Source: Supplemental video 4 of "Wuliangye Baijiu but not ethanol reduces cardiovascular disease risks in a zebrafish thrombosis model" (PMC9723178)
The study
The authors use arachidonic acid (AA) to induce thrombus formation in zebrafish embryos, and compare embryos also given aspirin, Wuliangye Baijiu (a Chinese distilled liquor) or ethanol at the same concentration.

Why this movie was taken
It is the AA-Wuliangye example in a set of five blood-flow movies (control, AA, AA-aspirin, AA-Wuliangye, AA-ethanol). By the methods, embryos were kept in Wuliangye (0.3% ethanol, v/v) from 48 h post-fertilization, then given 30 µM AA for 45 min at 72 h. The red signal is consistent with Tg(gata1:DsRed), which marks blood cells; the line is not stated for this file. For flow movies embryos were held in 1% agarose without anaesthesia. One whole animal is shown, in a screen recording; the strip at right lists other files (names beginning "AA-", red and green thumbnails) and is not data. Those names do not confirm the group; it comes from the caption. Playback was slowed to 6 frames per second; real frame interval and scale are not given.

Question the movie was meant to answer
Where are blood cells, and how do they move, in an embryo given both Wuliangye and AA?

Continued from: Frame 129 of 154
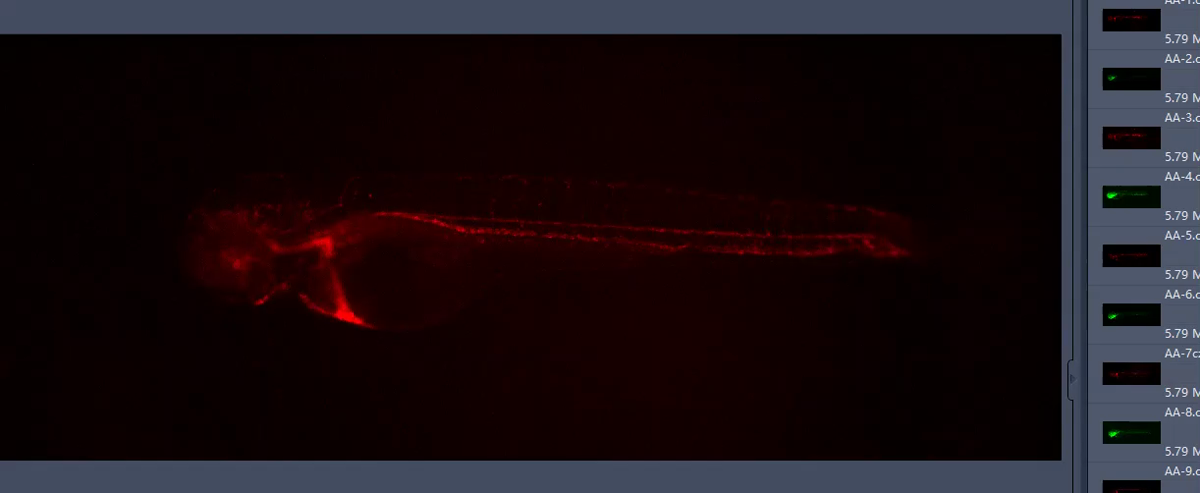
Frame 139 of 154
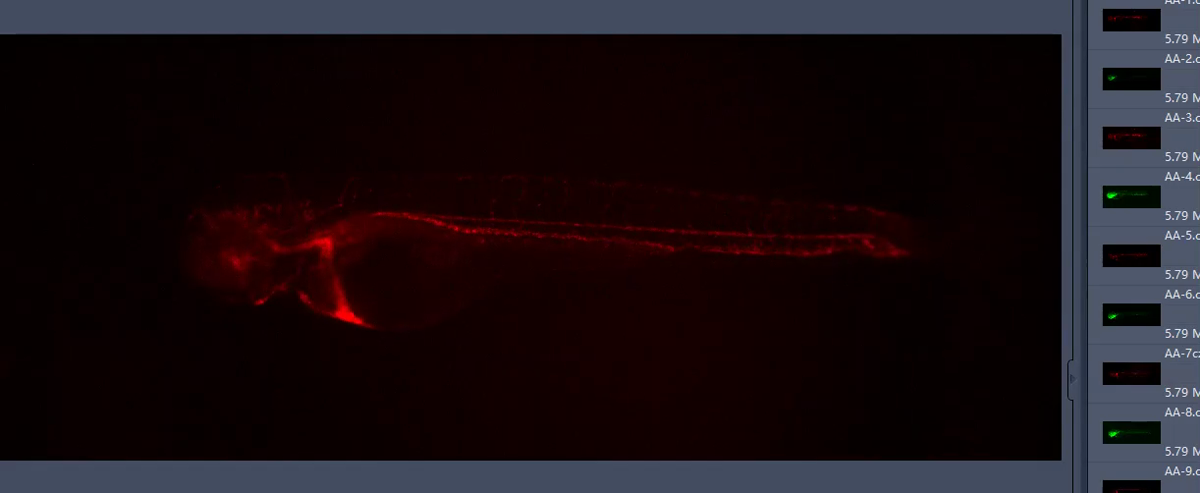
The heart again passes red cells through in pulses. The labelled strand begins as a taper, gathers a compact knot at its head end, thins to a faint tip, then regains the knot. The near-heart end of the vessel under the jaw, probably the ventral aorta, changes little at the same time, so delivery beyond the knot cannot be read from this interval alone. The inflow corner stays packed and the vein in the trunk keeps streaming headward, so venous supply is not visibly drained.

Just tailward of the slender vessel behind the head, the point that had brightened earlier dims as it begins to climb toward the back. A red cell creeping up an intersegmental vessel, and partly leaving focus, would do this, which argues against firm lodging there. The spot at the base of the slender vessel persists in place. The tail end gains no pool, so any sluggish flow remains local, with no sign of a spreading obstruction.

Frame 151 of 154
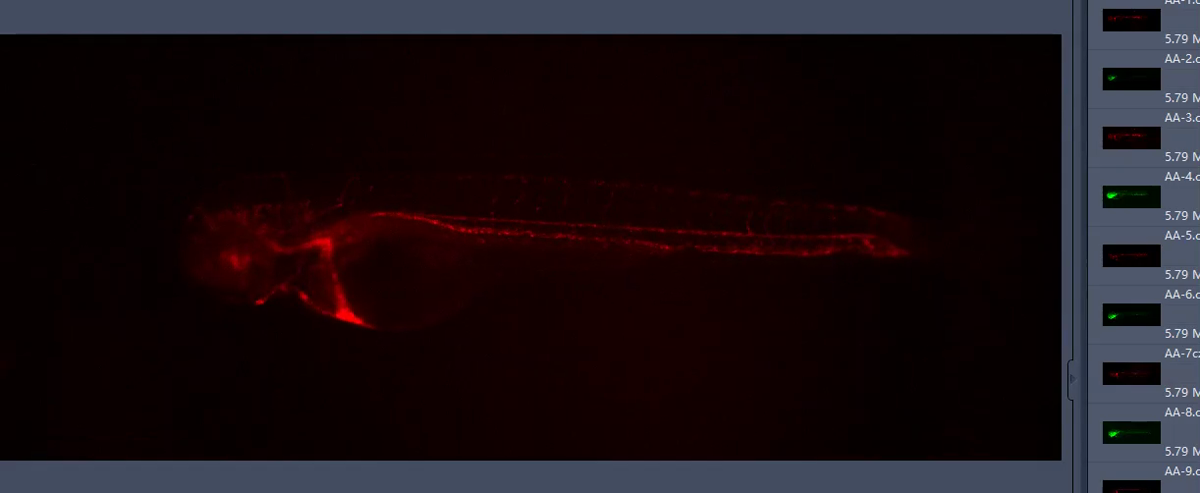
The heart keeps pulsing while single red cells become visible crossing the yolk toward it. In the common cardinal vein, a distinct bright cell or small cluster enters the upper part of the vein's lower stretch and moves heartward through each new picture. The vein looks beaded because of it, and its column narrows only slightly. The stretch above has been pale since the start, so this is not clearly a sparser return; the column is, if anything, brighter than in the middle of the movie. Movement of the bead is direct evidence that the vein is flowing. The inflow corner stays full and the tail end gains no pool.

The heart strand loses its head-end knot, becomes a taper, broadens and regains the knot, consistent with continued filling and ejection. In the anterior trunk, the faint point just tailward of the slender vessel behind the head climbs a little farther toward the back, as a slow cell in an intersegmental vessel would.

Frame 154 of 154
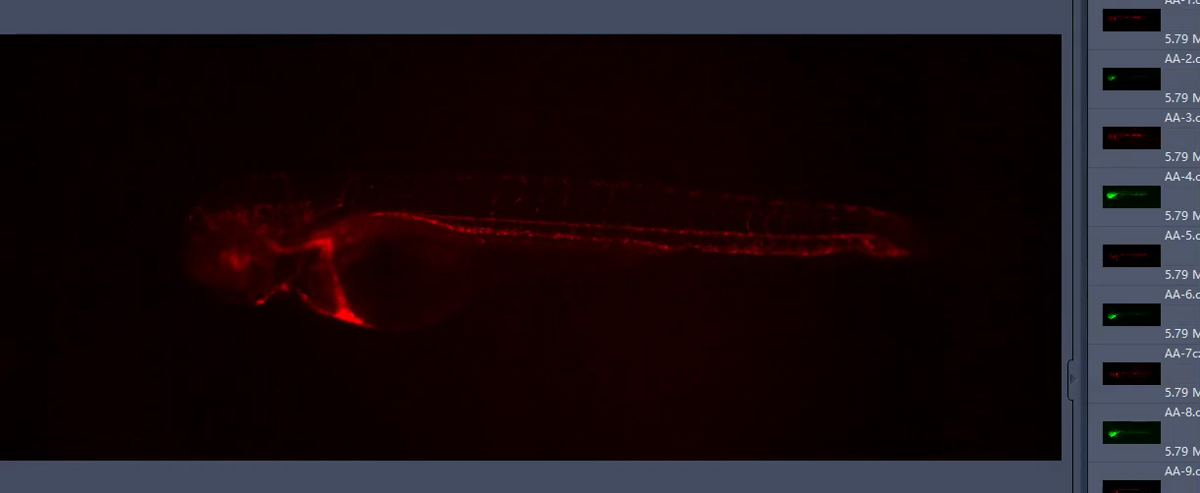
The heart ends the movie still passing red cells into its outflow. The labelled strand's head-end knot dims while a spot just beyond it, at the near-heart end of the vessel under the jaw, brightens, and the inflow side of the strand fills in. This suits a ventricle ejecting blood into the outlet while cells refill behind it; across the movie that outlet spot tends to brighten about a quarter of a pulse after the knot.

In the common cardinal vein the bright cell or cluster has moved still nearer the heart, so red cells continue to cross the yolk. In the anterior intersegmental vessels one faint mark becomes a brighter streak, as a squeezing cell might, while neighbouring points creep or hold still.

Overall, this embryo keeps a working main loop, with blood running tailward in the aorta and headward in the vein, slow flow toward the tail end, no growing tail pool and slow or pausing cells in fine branches. Whether Wuliangye, its ethanol or a weak AA response explains that cannot be settled from one embryo per group.

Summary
The heart drives red cells out through the gill-arch arteries and aorta; they return from head and trunk through the cardinal veins and cross the yolk to the heart. In this embryo labelled cells, probably gata1:DsRed red cells, occupied the whole loop from frame 1 to frame 154 and kept moving round it. The head-end knot of the heart strand returned about every 10 frames, the middle of the strand was brightest half a pulse away from it, and the outlet under the jaw about a quarter of a pulse after it. A real rate cannot be given, because the picture renews only every third frame or slower, its true interval is unknown, and a faster beat could be aliased. Aortic grain moved tailward by roughly 0.5% of body length per new picture in the front trunk, falling below 0.1% near the tail turn; venous grain moved headward, about 0.1% in the tail and 0.3–0.4% in the trunk. A bright cell or cluster was carried heartward across the yolk at frames 142–154. Cells in intersegmental and dorsal vessels crept, paused or turned corners. No growing tail pool appeared.

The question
Largely answered for this embryo. Red cells lie in the heart strand, common cardinal vein, head vessels, both trunk tracks and tail, with fewer in the intersegmental and dorsal vessels. They run tailward in the aorta and headward in the vein throughout, with pulses at the heart, and slowly in the fine branches. Neither progressive depletion near the heart nor progressive tail trapping is visible; small pre-existing clots cannot be excluded. In the control movie blood also runs both ways to the tail, with larger venous steps. In the AA movie the front-trunk steps are about a quarter of those here or less, and in the AA-ethanol movie the trunk grain does not measurably move. The AA movie's rear trunk freezes at a sharp straight edge, probably a recording fault, so its tail cannot be judged. With one embryo per group and unknown intervals, this agrees with better flow under Wuliangye but cannot show that it prevented thrombosis.

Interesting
1. Two bright points at the tail turn held position from frame 1 to 154 while blood crept past in the neighbouring vessels. They could be resident blood precursors, lodged red cells, small clots or a refilled bend. Confidence is high that they stayed, low on cause. High-speed confocal imaging of gata1:DsRed with a thrombocyte reporter such as cd41:GFP, before and after AA, would separate these.

2. The heart held only a thin strand of labelled blood, whereas in the control movie broad chambers filled and emptied in turn; the AA and AA-aspirin embryos also show thin strands. In this model AA lowers the red-cell signal in the heart (PMC10198549), so filling may be only partly preserved here. Embryo stage, tilt or a stretched heart could also explain it. Confidence in the difference is moderate, in a treatment cause low. Chamber volumes in stage-matched embryos would test it.

3. Cells in fine dorsal branches stop and start while the main loop flows: one slid headward along the dorsal vessel until about frame 43, then rested at a branch mouth for about 50 frames, and another descended an intersegmental vessel, nearly stopped around frames 76–124, then moved on. Low pressure and tight fit could cause this without clotting. Confidence in the motion is high, in the cause low. Cell tracking with an endothelial reporter across all five groups would tell.

